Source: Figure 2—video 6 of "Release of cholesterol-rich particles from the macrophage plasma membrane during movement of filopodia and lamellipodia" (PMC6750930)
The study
The authors work with cultured mouse macrophages, which were already known to leave particles of about 30 nm, derived from the plasma membrane, on the surface around them. They use live-cell imaging, electron microscopy and drugs that act on the cytoskeleton to ask how these particles come to be released.

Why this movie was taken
It is one of a set comparing macrophages in vehicle (DMSO), latrunculin A (depolymerizes actin) or blebbistatin (inhibits myosin II). This one is labelled "Blebbistatin" (30 µM). Thioglycollate-elicited mouse peritoneal macrophages were plated on glass-bottom dishes and incubated in medium containing the drug. Single panel, greyscale light microscopy, no fluorescent marker described. Images were taken every 5 min, and the legend gives an 18 h period. No clock or scale bar is visible in the two frames seen, and no scale is stated. The particles themselves were studied by electron microscopy, not in this movie. The legend does not say how long the drug had been present at the first frame.

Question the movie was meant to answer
What do the cell body and the cell edges, including any filopodia or lamellipodia, do over time in the presence of blebbistatin?

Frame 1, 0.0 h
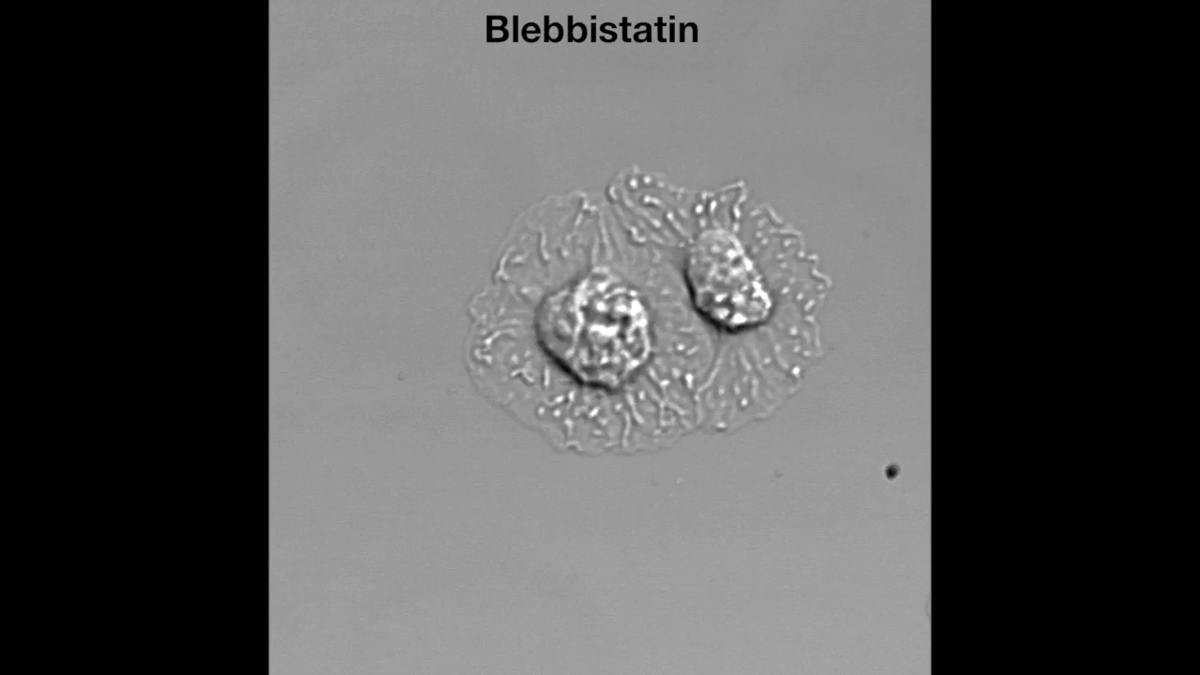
Two mouse macrophages sit side by side, each with a thick body holding the nucleus and most organelles, surrounded by a very thin lamella pressed onto the glass. In motile cells generally, branched actin polymerization pushes the edge outward, while myosin II pulls on actin filaments to generate tension, draw in the edge and help adhesions release. Blebbistatin inhibits myosin II's motor activity but leaves actin able to polymerize, so the movie asks how the edges and body behave when protrusion continues with little contraction. That matters because the particles these cells leave behind, too small to resolve here, could be shed as edges or filopodia move or pull away.

At this point both cells are well spread and attached. The larger cell's lamella reaches out on all sides with a mostly smooth margin, whereas its neighbour's is more scalloped and folded, suggesting ruffles. Refractive-index relief shows granular cell bodies and many short threads and beads, often radial, in the lamellae; these are probably mitochondria, vesicles or small membrane folds, which cannot be told apart without a marker. Neither cell has long filopodia or trailing retraction fibres clearly extending beyond its edge. Because prior drug exposure is unknown, this is not necessarily an untreated baseline, and one frame cannot show whether the edges are advancing or retracting. The movie holds only 126 distinct images; at the stated 5 min they would cover about 10 h rather than 18 h, so rates read from these times could be up to 1.7 times too slow.

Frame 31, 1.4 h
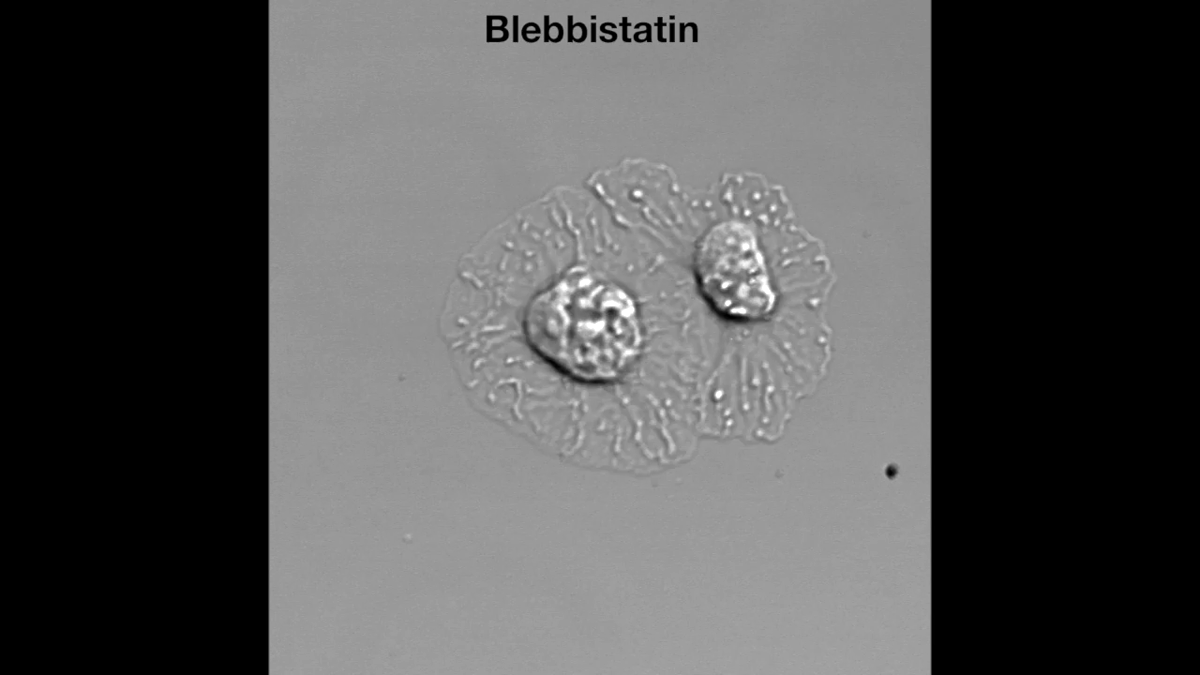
Both macrophages are spreading. The larger cell's thin lamella advances away from the neighbour and along its lower side, giving a broad, smooth front, and its cell body shifts a little the same way. Actin polymerization probably pushes this edge, since cells in the companion latrunculin A movie stay round; weaker myosin II pull may help, but a rounded cell in the companion vehicle movies also spreads, so spreading alone does not mark the drug. The neighbour gains a similar fraction of its area, roughly 15%. It reshapes its margin into broad lobes, with a deeper notch between the upper two, so protrusion is local and some edge probably lags or withdraws.

The two bodies move modestly apart while their lamellae stay in contact, so blebbistatin has not frozen them. Residual myosin activity, microtubule forces or passive drag from the spreading lamella could each move a body.

The lamellar threads and beads rearrange repeatedly but remain largely radial. That favours mobile organelles or changing membrane folds over fixed structures. Still no long filopodia or trailing retraction fibres are evident beyond the margins.

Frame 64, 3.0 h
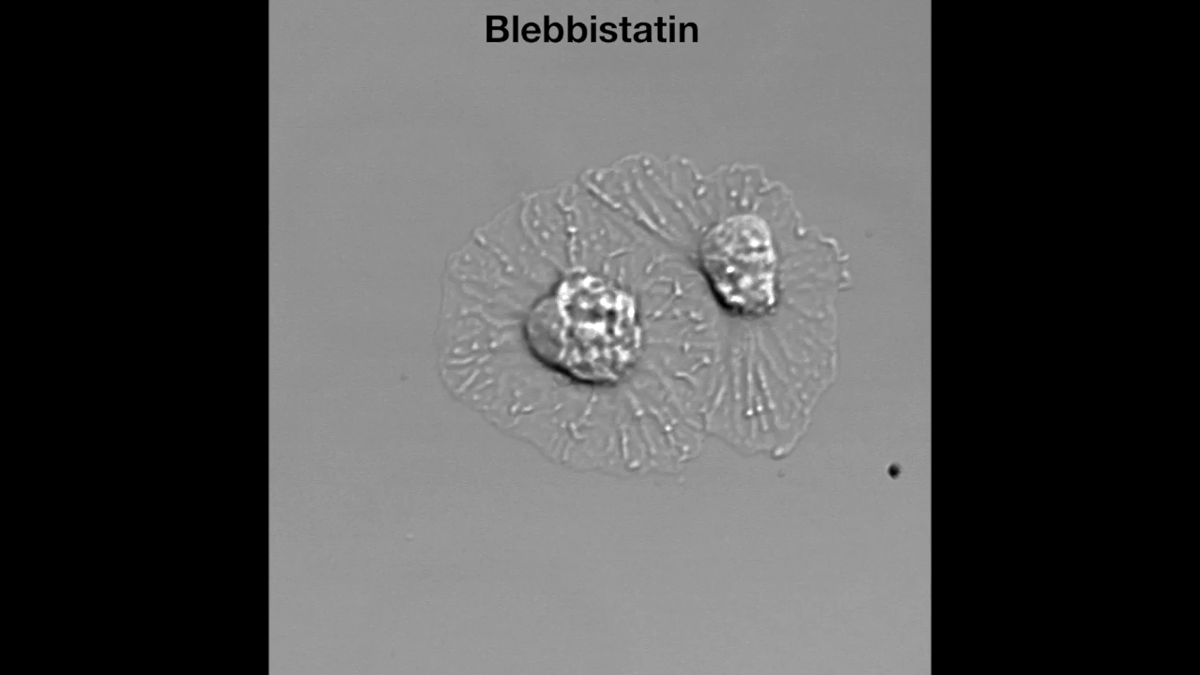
Both macrophages are still spreading, though more slowly: together they cover about a tenth more glass than at 1.4 h. The larger cell's front creeps outward while keeping almost the same outline, so protrusion still slightly outruns retrograde actin flow, membrane tension and adhesion limits, none of which this movie separates. Its neighbour now gains proportionally more. Its lower lamella pushes outward, and the notch between its upper lobes persists and then fills, leaving a more continuous fan. Continued actin polymerization with weak myosin II pull could explain this filling, but ordinary lamellipodial spreading could too.

Both cell bodies stay almost in place, so the earlier separation has not become sustained migration. Inside the larger body, a smooth domain, probably the nucleus, becomes distinct from the granular organelle mass and stays so.

Thick radial threads form and disappear within tens of minutes, while the neighbour's lower threads lengthen into a radial array, possibly organelles along microtubules or membrane folds. A small jagged projection on the neighbour's outer edge could be a ruffle or short filopodia; no long trailing fibres are evident.

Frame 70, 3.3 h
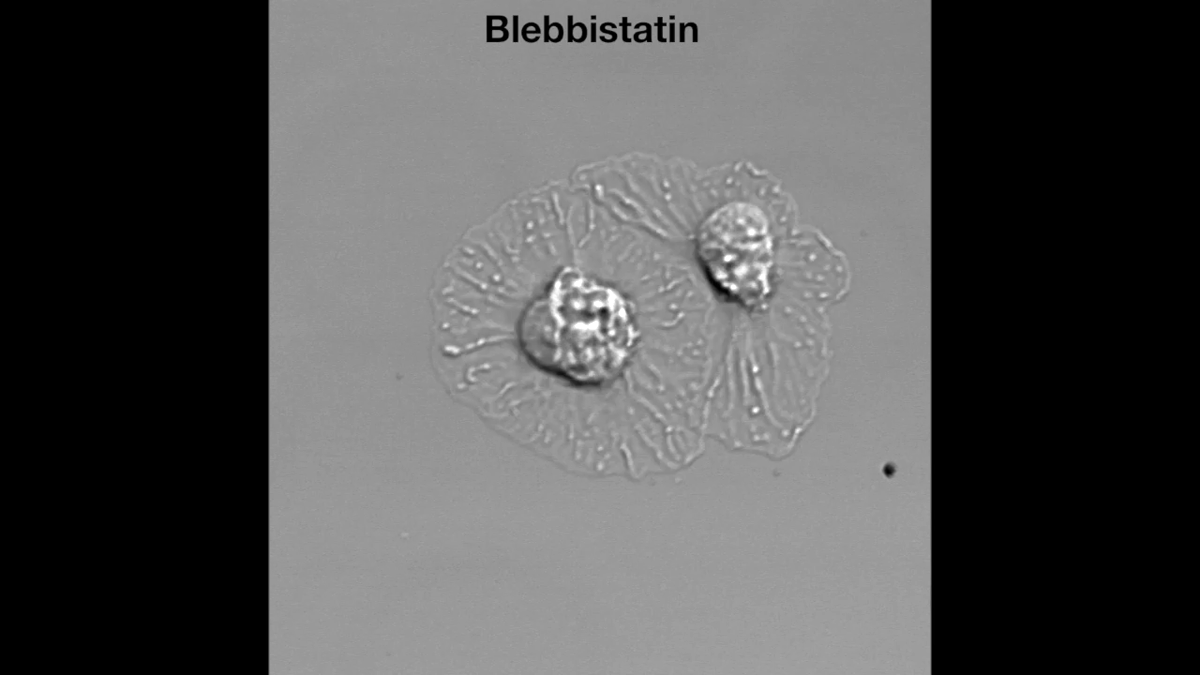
The neighbour is again protruding in separate sectors. The jagged patch on its outer edge has become a smooth, rounded lobe set off by notches, and another shallow notch marks its upper margin. A sheet-like outcome makes a ruffle or small lamellipodium more likely than filopodia for that earlier projection. The continuous fan I noted was therefore transient. Local switching of actin polymerization could produce these lobes, with slower or slightly withdrawing edge between them; membrane tension, actin flow or residual myosin could account for any withdrawal.

The neighbour's body shifts slightly toward its upper margin and tapers toward the lower lamella, as if still tethered there. The larger macrophage keeps creeping outward, by about 2% of its area in this short interval, so its edge has not yet reached a balance, and its upper outline becomes more evenly rounded.

Inside both lamellae, threads keep reorganizing: in the larger cell, the tangle facing the neighbour becomes more radial and a thick, bulb-ended thread appears on the opposite side. Transport along microtubules or shifting membrane folds could do this. No long retraction fibres appear beyond the margins.

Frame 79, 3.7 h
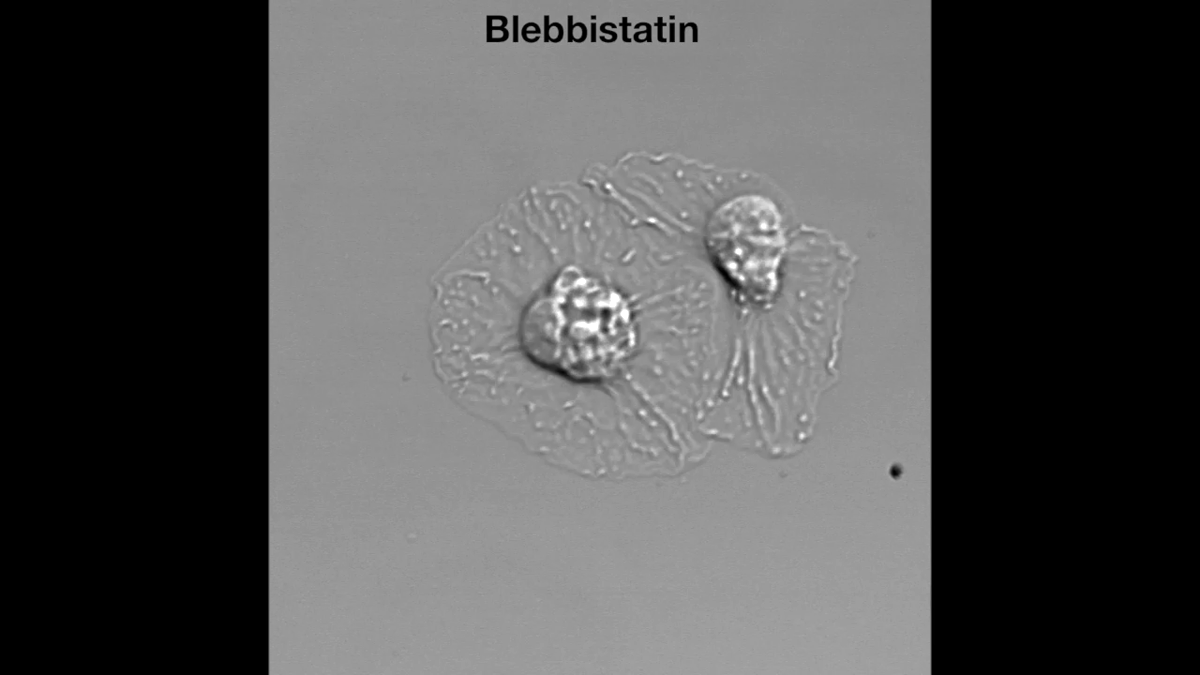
The neighbour is merging its separate protrusions again. Edge between its outer lobe and lower lamella advances and fills their notch, making one broad, angular front. Its upper margin loses its scallops and lies closer to the body, while the sector overlapping the larger macrophage narrows to a beaded tip. Withdrawal therefore still occurs in blebbistatin, probably by actin flow, membrane tension or residual myosin. The body shifts only slightly upward and outward, and small knobs appear at its lower end, where the lamellar threads converge.

The larger macrophage keeps widening slowly, by about 3%, while its far margin straightens between new corners, perhaps where adhesions hold it. Its bulb-ended thread is gone and the outer threads become short and tangled, while a pair toward the lower margin lengthens. Such turnover argues against stable bundles and fits mobile organelles or membrane folds. Neither cell leaves visible retraction fibres.

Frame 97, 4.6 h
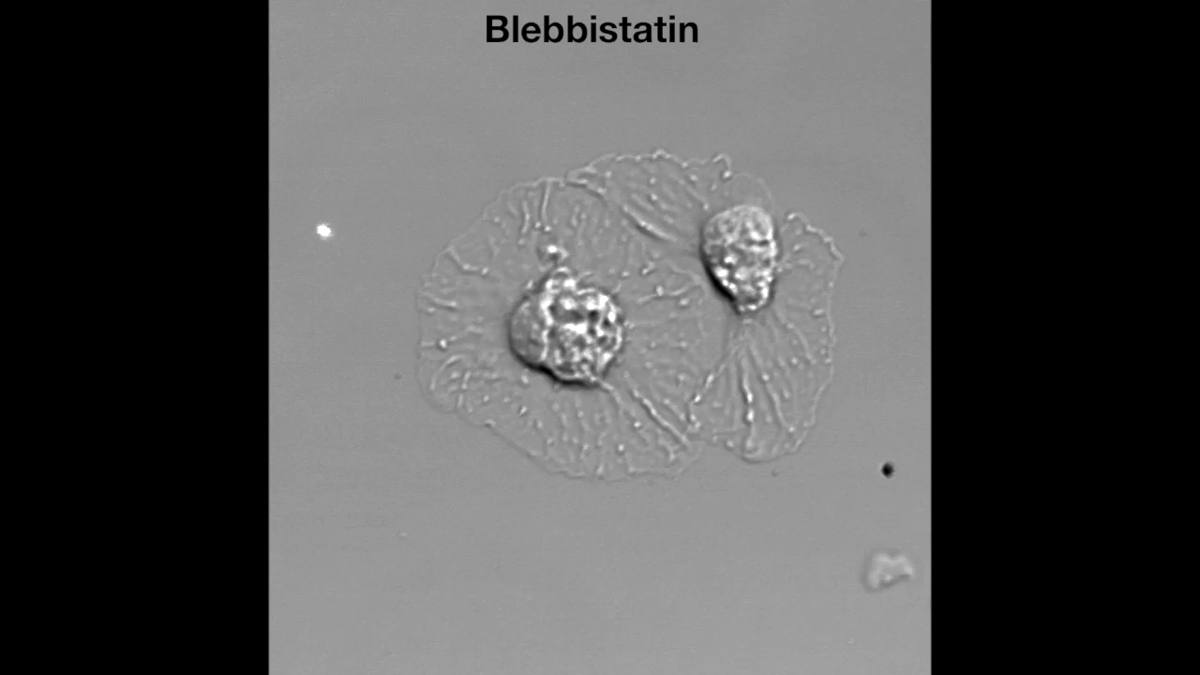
Both macrophages keep their place while their edges cycle, so protrusion without full myosin II activity is producing slow spreading and local remodelling rather than sustained migration. The larger cell's far margin scallops between corners midway, then refills into a rounder front, and the cell ends covering about 4% more glass. Renewed actin polymerization probably fills such gaps, while actin flow, membrane tension or residual myosin could open them. Its body eases a little farther from the neighbour.

The neighbour's angular outer front becomes a rounded lower fan, and its upper sector ends in a small folded corner beside a faint veil above the body. Its body eases back toward the lower lamella and tapers where the threads converge, consistent with a mechanical link or a microtubule-rich organelle corridor.

Long threads from the larger body toward the intercellular contact persist throughout, although their detail changes. I overstated turnover earlier: some tracks last, perhaps along microtubules or persistent folds. A new knob above this body could be a bleb, ruffle or settled particle. No long retraction fibres are evident.

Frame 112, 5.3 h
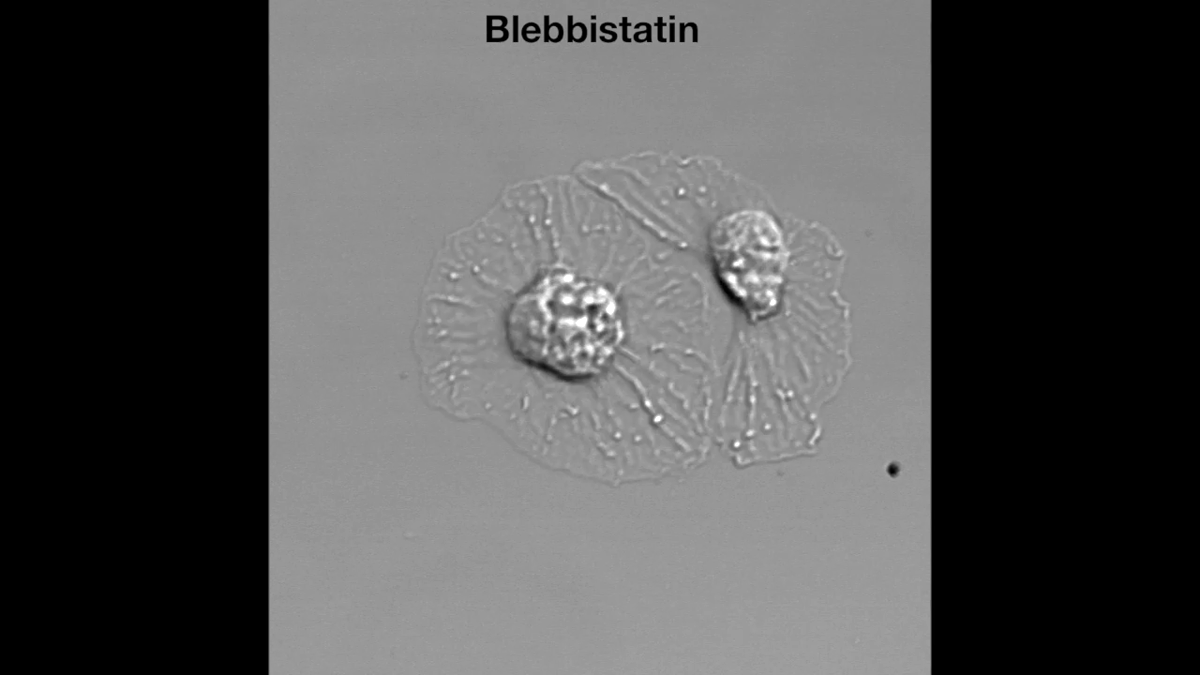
Both macrophages keep cycling their edges without migrating: their bodies move little, while protrusion and withdrawal redistribute lamella locally. The neighbour rebuilds its upper margin first. Its folded corner is gone within about 15 minutes, and the margin becomes a smooth, continuous arc beside the body, so that corner was probably a ruffle that settled or was reabsorbed. Later its rounded lower fan becomes a straight front between two corners, with a notch separating it from an advancing outer lobe. Adhesions may pin the corners while actin polymerizes unevenly between them. The larger cell gains only slightly at its far margin.

The knob above the larger body vanishes early, favouring a transient surface structure or loose particle, and the remaining bump flattens by the end. Threads toward the contact fragment, multiply and lengthen again, so I should revise my last note: the corridor persists, but individual threads do not. Microtubule-guided organelles or recurring membrane folds would both fit. No long retraction fibres appear.

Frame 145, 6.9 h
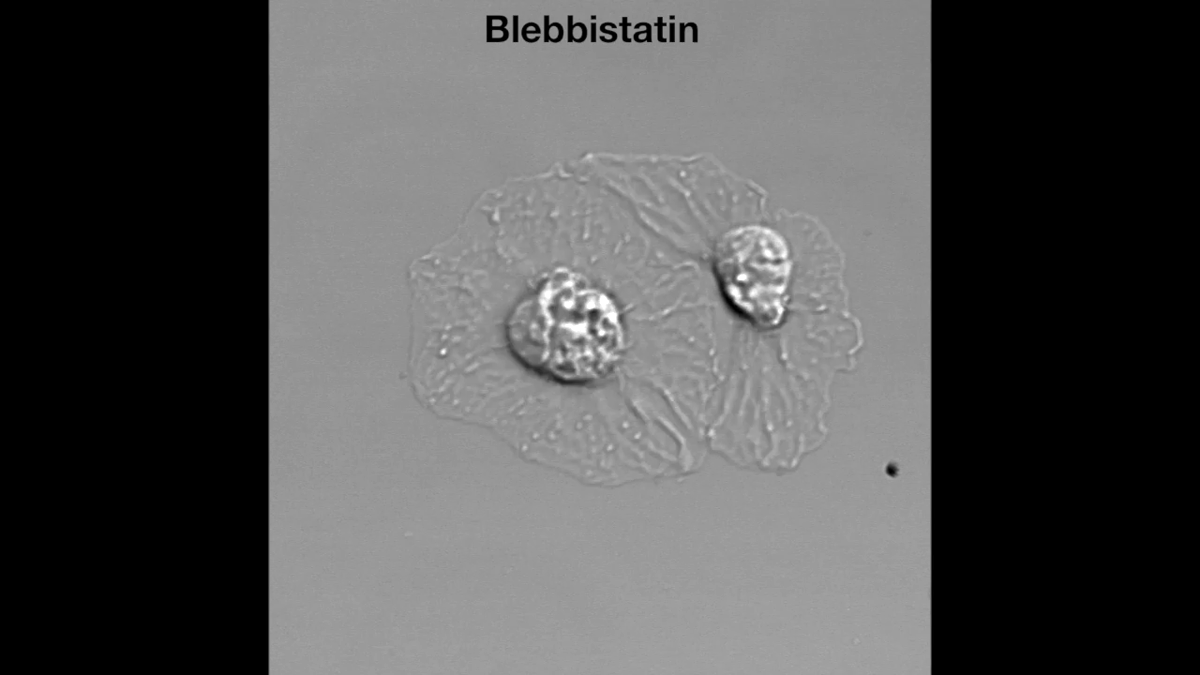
Both macrophages reshape their lamellae without migrating, and the larger one still spreads. The neighbour's squared lower front rounds into a fan within the first hour, so any adhesions pinning its corners were short-lived. It later pushes a small lobe from its outer edge, while its upper margin becomes angular. Its body slides modestly toward the lower fan and ends in a knobby taper, consistent with a lasting mechanical or microtubule link there rather than directed travel.

The larger cell's body stays put, but its lamella extends its upper far side, probably by continued actin polymerization, and the cell gains about 5% in area. A smooth domain, probably the nucleus, bulges more clearly beside the granular organelles. The bump above this body is visible again, so its flattening was temporary.

The long beaded line in the overlapping lamella lasts over an hour before softening into finer lines, which fits a folded edge better than moving organelles. Threads toward the contact persist as a corridor, while upper ones fragment, turn radial again, then scatter. No long retraction fibres appear.

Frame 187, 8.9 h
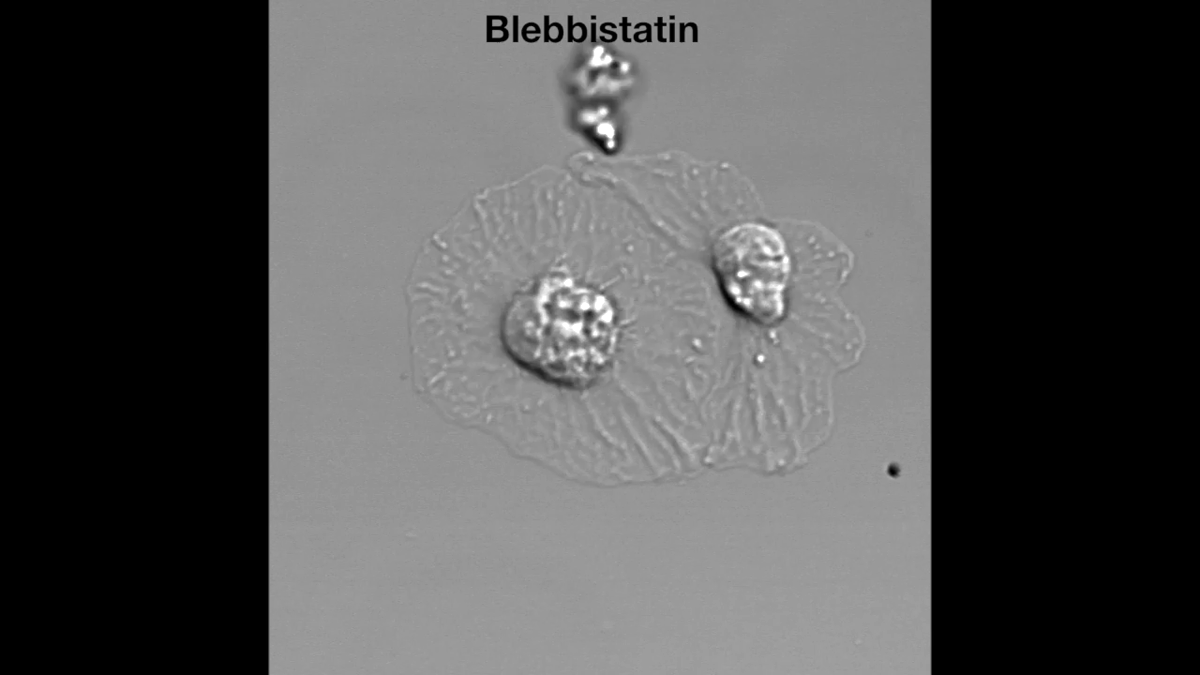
Both macrophages stay spread and in place while their edges keep cycling, so this long in blebbistatin still gives local protrusion and withdrawal without travel. The neighbour's angular upper margin relaxes into an arc. Its small outer lobe first merges into a smoother edge, then late in the interval that edge splits into two rounded lobes around a deep notch, probably from uneven actin polymerization.

A bright granule sits at the tip of the neighbour's tapered body for about an hour, then from about 8.1 to 8.6 h moves outward into the lower lamella by nearly half the body's width, and has turned back slightly by 8.9 h; a second stays near the tip. A vesicle moving along microtubules would fit, though such slow travel also suits surface material carried on the membrane.

In the larger cell, threads toward the contact break into finer lines, while upper and lower threads become more radial.

A refractile, partly out-of-focus clump arrives suddenly beside the shared upper margin. It is probably a loose cell, debris or precipitated drug, since blebbistatin can form aggregates above 10 µM (PMC4886532) and neither macrophage visibly shed it. Still no long retraction fibres appear.

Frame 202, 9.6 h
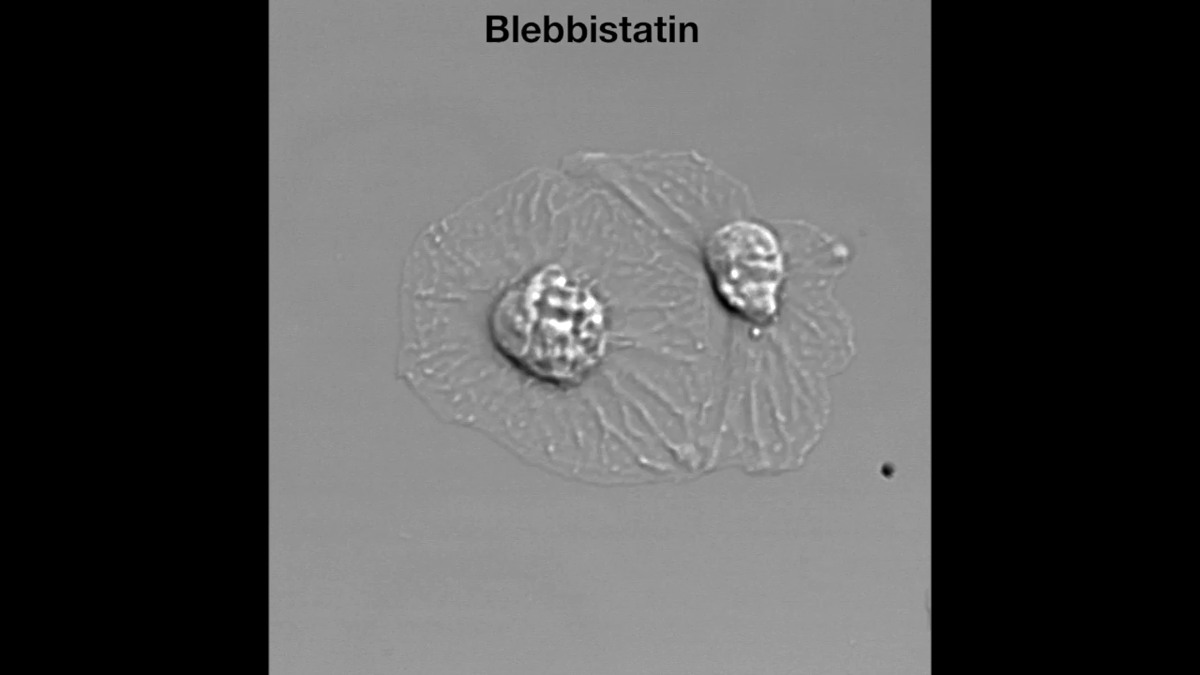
Both macrophages stay spread and nearly in place, recycling edge and internal structure rather than travelling. The bright granule below the neighbour's body continues back at a nearly constant pace and now sits almost against the tapered tip. Such even, slow movement suits surface material or a membrane-linked vesicle carried by inward flow of actin or membrane; dynein-driven return along microtubules remains possible. In fibroblasts, surface beads move inward almost as fast in blebbistatin as without it, so actin polymerization can drive such flow (PMC5299216).

The notch between the neighbour's outer lobes partly fills, so local protrusion continues. Its curled upper corner opens through a pointed form into a broader flap, joined to the body by straight, nearly parallel lines. These suggest a sheet folded or stretched where the cells overlap. A round knob now lies on the upper outer lobe; a floating particle passed close by earlier, so it may be settled debris rather than a bleb.

In the larger cell, threads toward the contact scatter, then re-form radially, so this corridor recovers. The refractile clump is gone by the next image without visibly disrupting either margin, supporting passing material. No long retraction fibres are evident.

